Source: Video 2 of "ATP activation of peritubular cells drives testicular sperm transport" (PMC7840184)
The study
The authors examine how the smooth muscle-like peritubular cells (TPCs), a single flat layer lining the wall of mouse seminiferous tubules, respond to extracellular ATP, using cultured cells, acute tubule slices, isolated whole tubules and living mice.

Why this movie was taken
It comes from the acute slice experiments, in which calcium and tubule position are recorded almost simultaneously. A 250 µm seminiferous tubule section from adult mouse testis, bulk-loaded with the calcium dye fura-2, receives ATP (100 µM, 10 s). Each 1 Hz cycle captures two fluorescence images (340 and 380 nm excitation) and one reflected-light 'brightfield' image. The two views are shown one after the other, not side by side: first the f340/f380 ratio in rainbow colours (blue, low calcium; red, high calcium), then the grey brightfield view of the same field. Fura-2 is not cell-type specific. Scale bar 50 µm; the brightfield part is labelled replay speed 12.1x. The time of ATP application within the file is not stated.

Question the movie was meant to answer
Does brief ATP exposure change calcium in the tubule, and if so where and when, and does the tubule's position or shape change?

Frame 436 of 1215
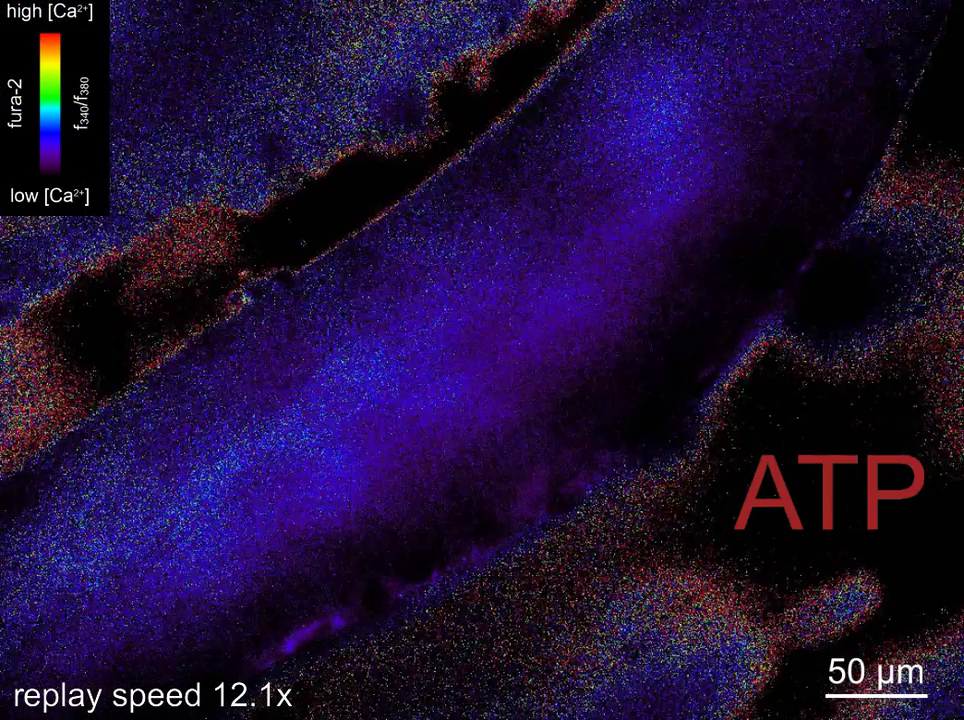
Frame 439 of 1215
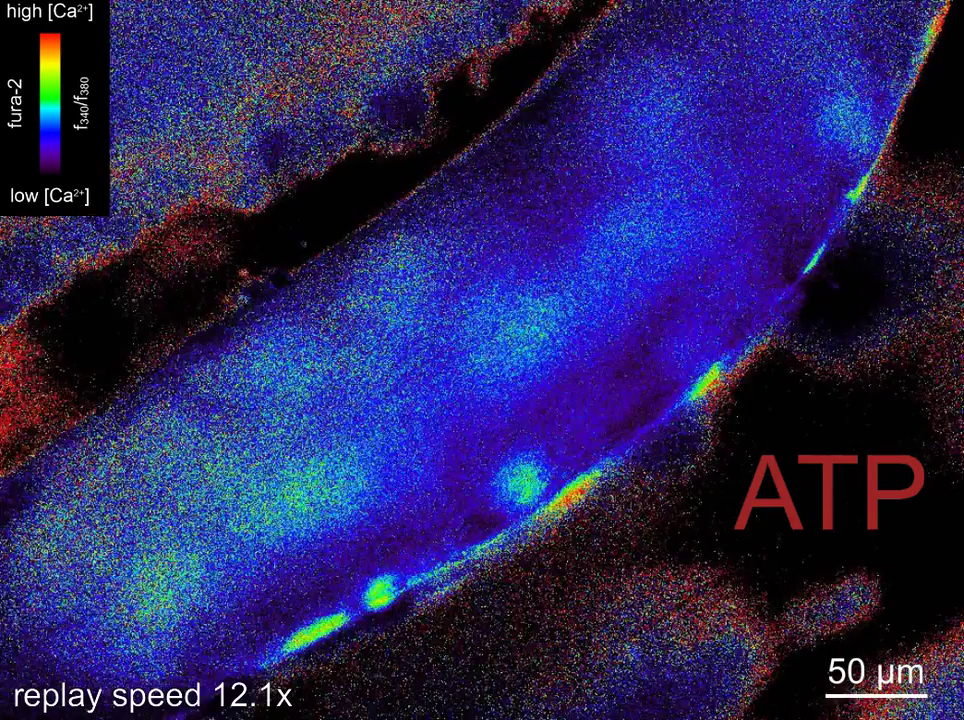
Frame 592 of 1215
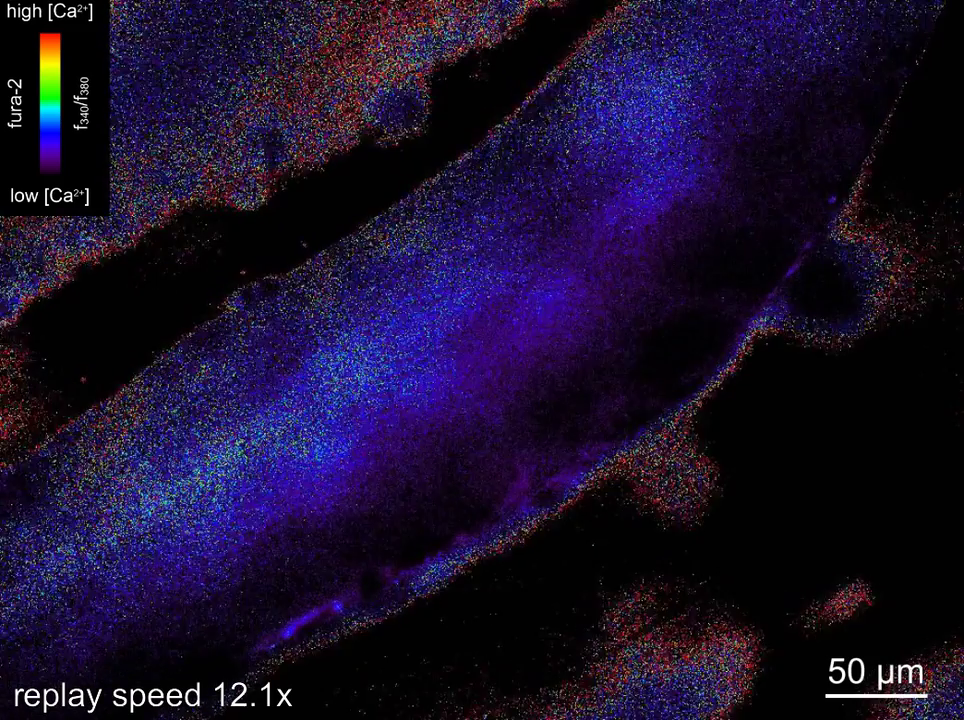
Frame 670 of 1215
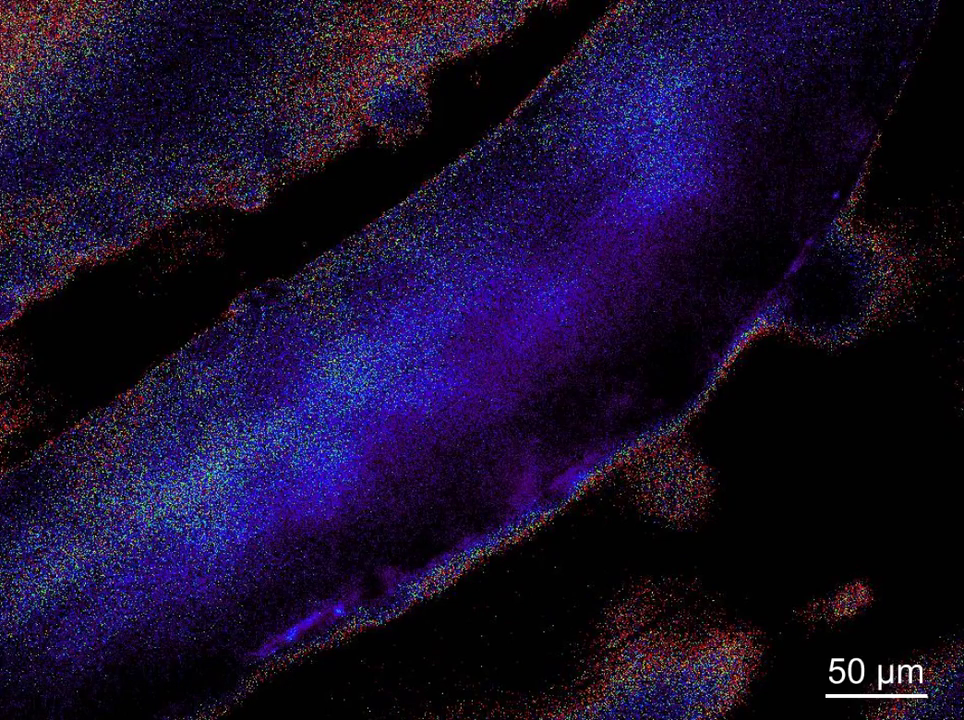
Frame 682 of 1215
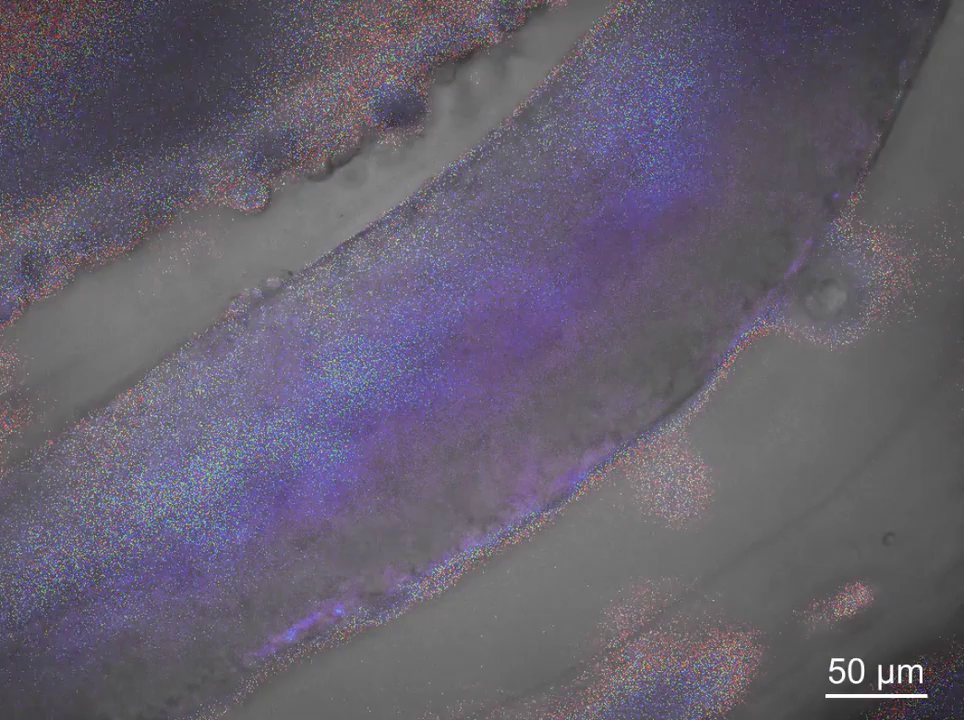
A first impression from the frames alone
A round body that is darker than its neighbours at rest becomes one of the strongest ATP responders, then goes dark again. In the close-ups, a small round dark gap sits beside the lower-left TPC before ATP. At 439-451 a bright rounded profile lies at that same position, about as strong as the TPCs, and it looks larger at 451 than at 439. By 520-624 a dark round gap is back at about that place. The notes reported the bright profile but did not link it to a resting dark body. A discrete body, dark in the resting display and bright with ATP, suggests a real cell, for example a spermatogonium, Sertoli base or TPC nuclear bulge, more than diffuse blur. A bright out-of-focus TPC overlying a dim cell remains possible. The change from dark to bright is seen; cell identity is inference.

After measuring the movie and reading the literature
Dark round cell by tubule wall answers ATP
In one slice of mouse testis, one round cell-sized body just inside the tubule wall shows the lowest calcium colour before ATP, switches within about one second to nearly the level of the neighbouring muscle-like wall cell, and then goes dark again.

Raw 340 and 380 nm images, a z-stack and a cell marker would decide this case, and none exists for this file. What follows concerns one body, one ATP pulse and one movie.

Just inside the tubule wall, beside the lower-left labelled peritubular cell (TPC), sits a round spot about 12 µm wide at the bottom of the calcium colour scale: 0.011-0.014 against about 0.03 around it. In the first responding image, one second later, a compact bright body lies on the same place, displaced less than 3 µm, while the TPC also shifts right and up. It reaches 0.81, close to the TPC's 0.87, and falls in step with it. A dark hole is visible there again by frame 520, though automatic tracking of the hole often failed.

The switch is uncommon. Of 18 dark minima near this wall, two become strong discrete bright bodies; of 11 bright maxima at frame 439, the same two overlie clear dark discs. The second lies at the authors' central labelled TPC, so the switch does not exclude a TPC. The other two round bodies named by the first reader respond but are not dark at rest, leaving 1 of 3.

How low the resting calcium is cannot be read: 96% of the body's pixels lie at the display floor, as does empty background. An indirect hint favours a dye-loaded cell. Relative noise at plateau is 0.049, like the TPC's 0.054 and below the haze at 0.155-0.39. Compression could contribute, and a blurred body is equally smooth, so this is inference.

Round shape and position inside the wall fit a basal germ cell. The paper points there too: Fig. 2G marks a similar ATP-responsive round body as a 'putative spermatogonium', and young mouse spermatogonia have ATP-gated channels. But that body is visible above its surroundings at rest. A TPC bulge is the main rival, a Sertoli base is possible, and a bright cell out of focus over an unrelated gap is less likely given the coincidence.

Video 3 shows no clear repeat, 0 of 1 testable; Video 5 cannot resolve cells. Fig. 4 plots TPC signals only.

Verdict: the dark-bright-dark switch is seen. Germ-cell identity is favoured at about even odds; cause and true resting calcium are untested. The kind of event is already in the source figure; what is new is the floor-level resting display of one body.

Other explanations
1. TPC or its bulging nuclear region, slightly out of plane: about 25%.
FOR: timing matches the adjacent TPC; the spot at the central labelled TPC also goes dark to bright (0.023 to 0.83); TPC-only GCaMP slices show some glow inside the wall.
AGAINST: round and inside the wall, while in-focus TPCs are flat.

2. Sertoli cell base or nuclear region: about 15%.
FOR: Sertoli cells raise calcium to ATP.
AGAINST: compact sphere; dye loading is reported as strongest in the outermost layer.

3. Bright out-of-focus cell over an unrelated dim cell or dye-free gap: about 10%.
FOR: widefield imaging; resting pixels look the same as empty background.
AGAINST: coincidence, compactness, switch in place and return of the hole.

4. Display floor or masking. Partly operating: it makes the resting state look black. It cannot produce 0.6-0.8 at peak, and most of the 18 dark minima do not switch.

5. Movement bringing a bright neighbour over the hole.
AGAINST: only about 5 px shift at 439, and the TPC stays separate.

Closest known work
Nearest: PMC7840184 (source, opened), Fig. 2G. Same: a round body just inside the wall beside a TPC brightens to 100 µM ATP in a fura-2 slice, named 'putative spermatogonium'. Different: already brighter than its surroundings at rest, no trace. Left as new: only that one such body in Video 2 is at the display floor at rest and returns there.
- PMC9037061 (review, same group, opened, passages): summarises ATP-evoked P2X4/P2X7 currents in prepubescent mouse spermatogonia and Sertoli calcium responses to ATP; no dark-to-bright imaging in the passages read.
- PMC13399359 (PLoS Biol 2026, opened, passages): cell type-specific calcium signals, spermatogonia identified by basal position and spherical shape; the passages read concern mainly spontaneous activity.
- PMC3225664 (Sertoli purinergic signalling): not in the open collection, not read. The primary Fleck 2016 spermatogonia paper was not found by search.

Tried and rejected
- Raw 340/380 traces, z-stack, marker: needed, cannot be run on this file.
- Resting level of the body against empty background: cannot be told apart, 96% and 100% of pixels at the floor.
- Timing to separate body from TPC: uninformative.
- Dark-to-bright for the central and upper round bodies: rejected.
- 'All dark gaps brighten': rejected, 2 of 18 do so as strong discrete bodies.
- Dark-to-bright as evidence against a TPC: rejected.
- Repeat in Video 3: none clear. Video 5 as a TPC-only control: not resolvable.
- Automatic tracking of the returning hole: unreliable in many post frames.
- First noise estimate was too coarse; repeated with a high-pass measure.
- Brightfield cell border: not clear.

